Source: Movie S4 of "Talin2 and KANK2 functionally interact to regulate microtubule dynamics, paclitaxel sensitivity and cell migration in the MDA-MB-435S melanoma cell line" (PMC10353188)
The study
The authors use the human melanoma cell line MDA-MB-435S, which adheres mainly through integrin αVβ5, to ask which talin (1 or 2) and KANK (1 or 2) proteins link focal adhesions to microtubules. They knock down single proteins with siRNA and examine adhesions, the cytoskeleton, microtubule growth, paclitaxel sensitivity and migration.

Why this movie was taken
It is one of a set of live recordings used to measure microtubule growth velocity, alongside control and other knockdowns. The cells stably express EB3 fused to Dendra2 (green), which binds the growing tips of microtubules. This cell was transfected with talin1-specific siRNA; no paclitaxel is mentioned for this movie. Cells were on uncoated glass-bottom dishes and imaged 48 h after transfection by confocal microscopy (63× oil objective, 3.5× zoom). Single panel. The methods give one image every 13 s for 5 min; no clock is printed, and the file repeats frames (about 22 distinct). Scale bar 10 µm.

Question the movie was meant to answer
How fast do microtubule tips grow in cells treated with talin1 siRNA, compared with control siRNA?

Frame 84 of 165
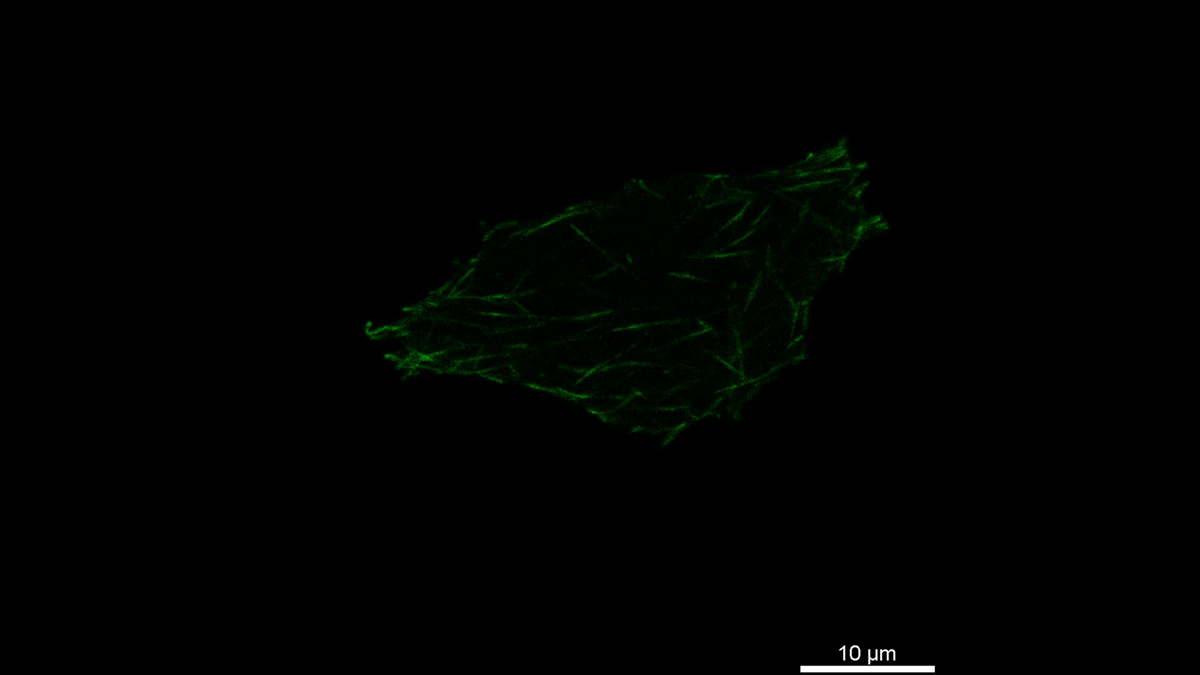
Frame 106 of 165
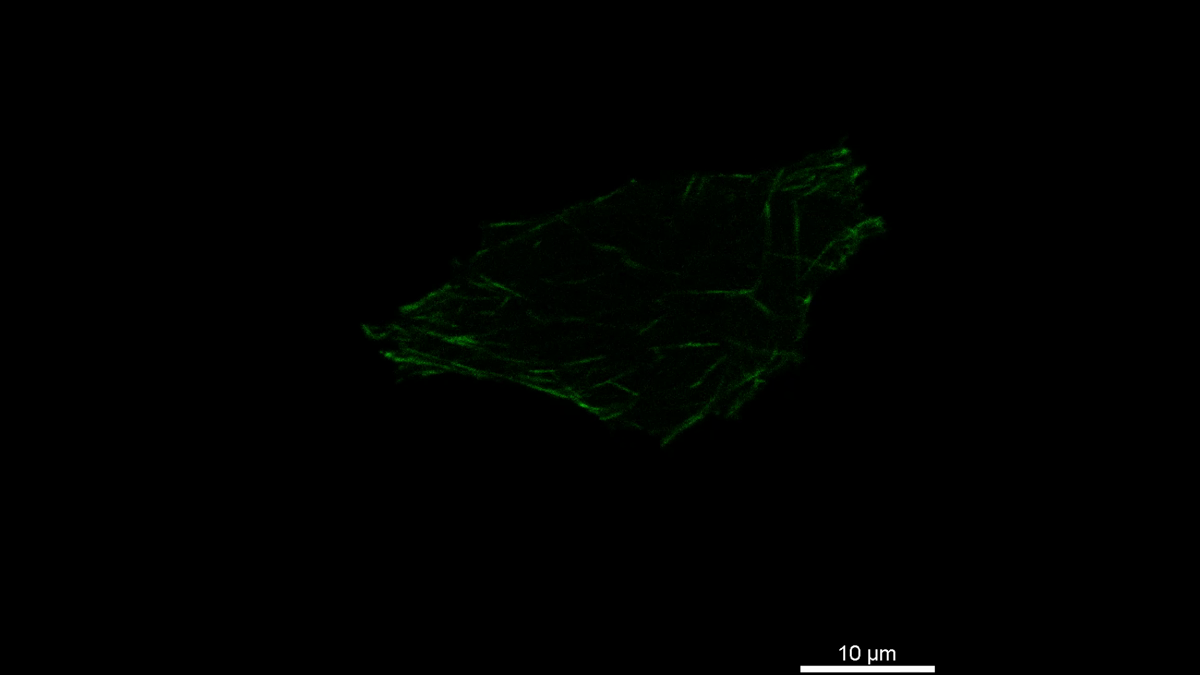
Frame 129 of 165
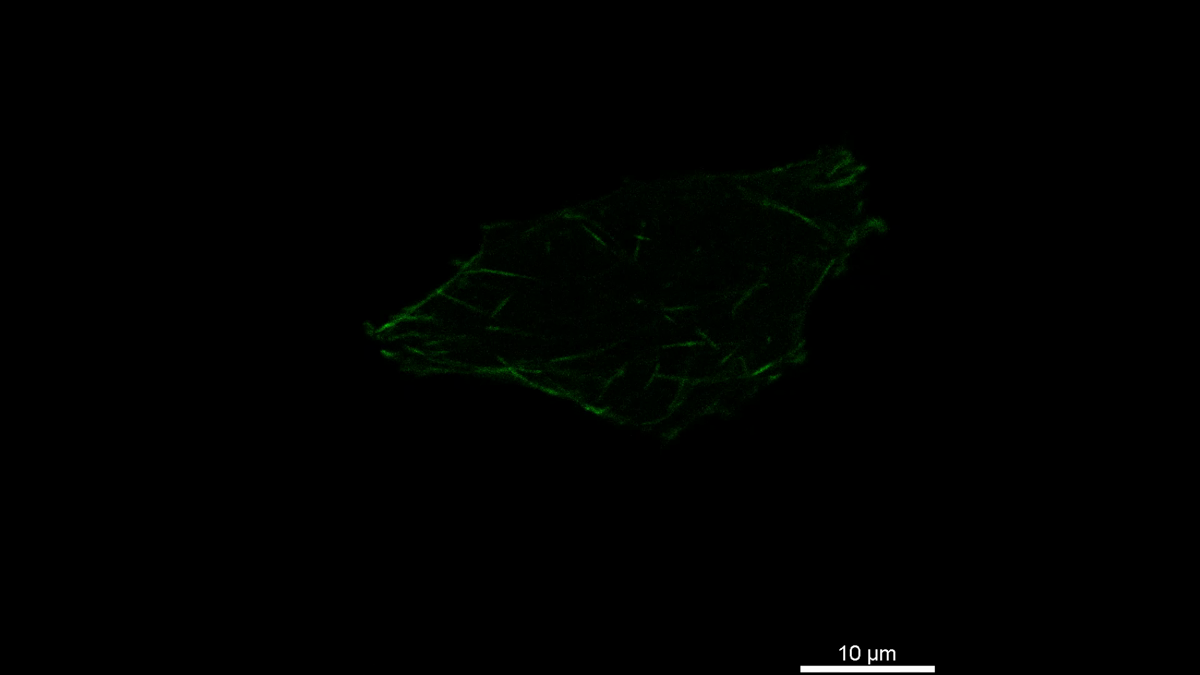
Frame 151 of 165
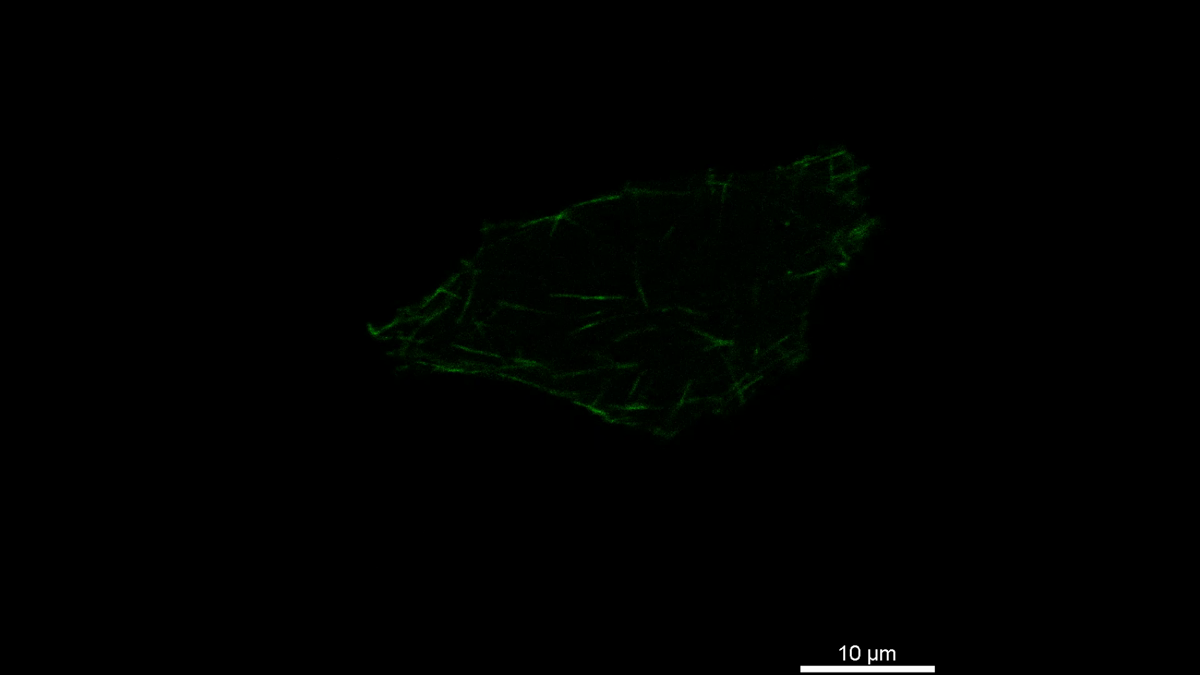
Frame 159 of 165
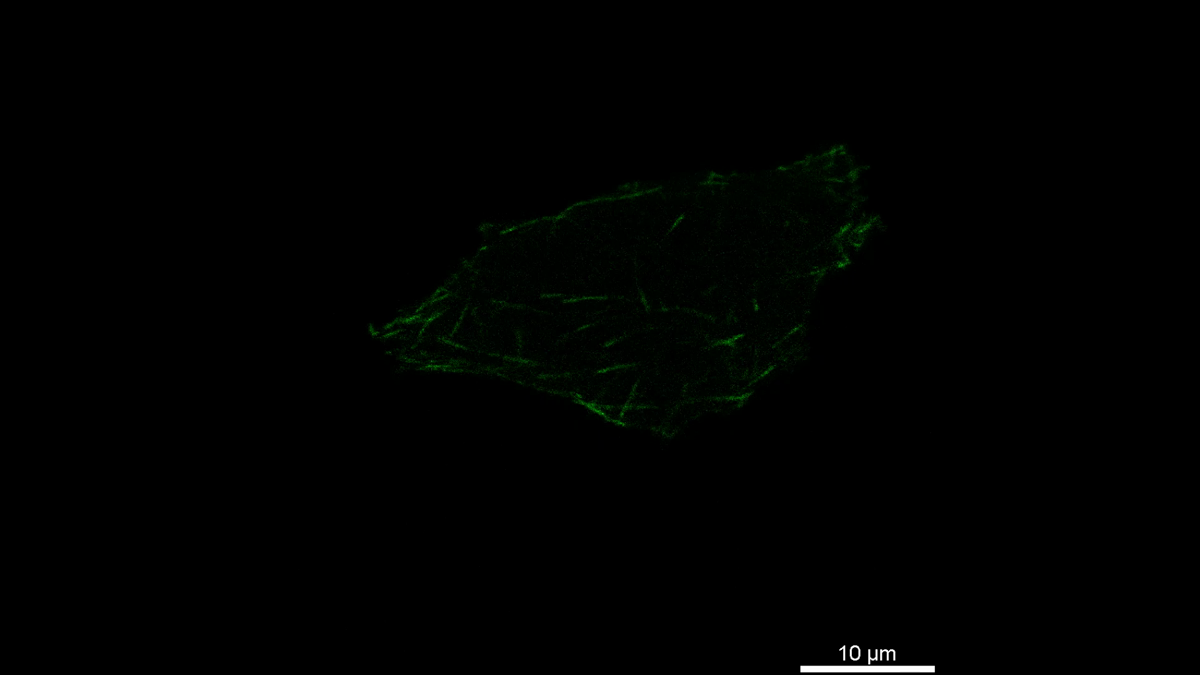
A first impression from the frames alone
Successive microtubules appear to reach the same small stretch of cortex along nearly the same approach path. Frames: around frames 77-91 an oblique EB3 streak approaches this point, and its path fades back from the margin. A faint junction is still there at 106 and EB3 is concentrated there at 118. Another streak follows a similar oblique path at 122-129. Arching or short approach tracks join the edge within roughly 0.5 µm of the same place at 136-151 (by eye). The notes describe single turns, not repeated use of one site. Known: repeated targeting of focal adhesions by microtubules is described in other cells, and talin-KANK is one proposed link. Inference: a persistent local guide (adhesion, actin cable or stable older microtubule) steers successive ends here. If it is an adhesion, some targeting would persist in this talin1-siRNA cell, perhaps through talin2 or remaining talin1.

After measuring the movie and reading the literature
Several microtubules meet one edge spot, probably coincidence
In one melanoma cell treated with talin1 siRNA, three or four growing microtubules met the same one-micron stretch of cell edge within about 100 seconds, which is not clearly more than chance would give on such a busy edge.

Two tests come first because they limit everything else. Whether an adhesion, actin cable or KANK patch lies at this spot cannot be tested: only EB3 is labelled. And the test for more arrivals than chance came out non-significant.

What is seen: at one site in one talin1-siRNA cell, four microtubule tracks meet about one micrometre of upper margin over roughly 100 s. One oblique microtubule arrives around frames 84-91 and its fading shaft still marks a junction at 106; two more join at 129-136 and a short one from below at 144-151. Two are visible together at 129, so this is not one microtubule flickering through focus. The detector places three of the four at the site and the other about 1 µm away.

The stronger wording is not borne out. Three to four micrometres out, most later paths lie about 6-16 degrees from the first, and one comes from below. EB3 is at or above the 96th percentile of the margin from 114 to 159, and brightest at 136-151, but edge-parallel microtubules also made the spot bright at frames 1-16 and 61-84.

Is it more than chance? With all 30 detected events on the 20-µm margin, the site holds 3 and random placement averages 4.6 at its busiest point. That count includes shallow edge-followers, so I re-ran it. With steep approaches only, the relevant images, and the hand-seen fourth arrival added, the site holds 4 of 13, the random maximum is 2.6 and P=0.106, even though the window was chosen after seeing the event. Across 12 settings P ranges from 0.11 to 1.00. This does not establish chance; a modest local guide could be missed. The detector does pick out the dense cell end near (866,168).

Other places: (633,178) is used twice; a busy place near (758,174) shows only two or three clear approaches on checking. Frequently hit bins occur in 5 of 5 other movies by automatic count, unchecked by eye.

Ordinary convergence is best (about 65%), local capture second (about 23%). Residual adhesions are plausible after talin1 siRNA, though KANK2 in isolated adhesion complexes falls to 0.08.

The paper uses the movies for growth speed; I found no arrival sites in the passages read or in Figs 1-6; Fig S8 pictures could not be opened. Tethering of ends near adhesions, several tips at one adhesion and guidance along actin are already published with labelled adhesions, leaving only untested persistence after talin1 siRNA.

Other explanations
(1) Local cortical capture or adhesion guide, about 23%. For: steady late EB3 spot, ends from two directions, tight endpoints, near-threshold strict test, residual adhesions after talin1 siRNA. Against: no significant clustering; no label for adhesion, actin or KANK; spot also bright from edge-parallel microtubules at frames 1-16 and 61-84; KANK2 in isolated adhesion complexes falls to 0.08.
(2) Guidance along an older microtubule shaft, about 8%, for B and C only (2 of 4). For: shaft A faint but visible at 99-106 and the 42-degree branch at 121 lies near A's line. Against: the other new tracks lie 6-16 degrees away; D does not share the path.
(3) One microtubule shrinking and regrowing or blinking through focus, about 4% for the set. Against: B and C coexist at 129. Possible for A and one later streak at 13-s sampling.
(4) Edge dent trapping microtubules: the late EB3 line looks kinked, but the outer edge stays at y=203-210 and chord deviation (-2.7 to 5.3 px) has no trend.
(5) Drift, saturation, repeated frames, bleaching: edge stable, saturation under 0.1% of pixels, which includes the scale bar, repeats averaged, intensity normalised per image.

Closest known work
Nearest: PMC4995097 (opened, passages): in HeLa, plus ends are tethered at cortical complexes near peripheral adhesions with slow persistent growth; KANK1-talin1 binding organises these. Same: ends dwelling at a discrete cortical place. Differs: labelled adhesions and complexes there; none here. PMC11217342 (opened, passages): light-driven KANK1-talin linkage raises the number of tips at one adhesion, then withdrawal and sliding; adhesion marked and induced. PMC5476826 (opened, passages): EB1 tips guided along F-actin to zyxin-marked adhesions by ACF7. PMC7063070 (opened, passages): same cell line, KANK2 links αVβ5 adhesions to microtubules; no live tip targeting in passages returned. Left as new: only that it might persist after talin1 siRNA, which is untested here.

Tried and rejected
First arrival map missed the hand-seen arrivals; outline tightened and band widened until it recovered A, C, D and the (633,178) case, so the detector was tuned on the cases it is used to count. It also counts shallow edge-followers, which inflates the chance expectation; re-run with angle and time cuts. Dent test: no trend. Identical path: rejected. Whole-outline main-cell clustering is significant at ±0.5 µm (P=0.02 for the maximum) but that maximum is the dense cell end at (866,168), not this site. Between-condition comparison not used.

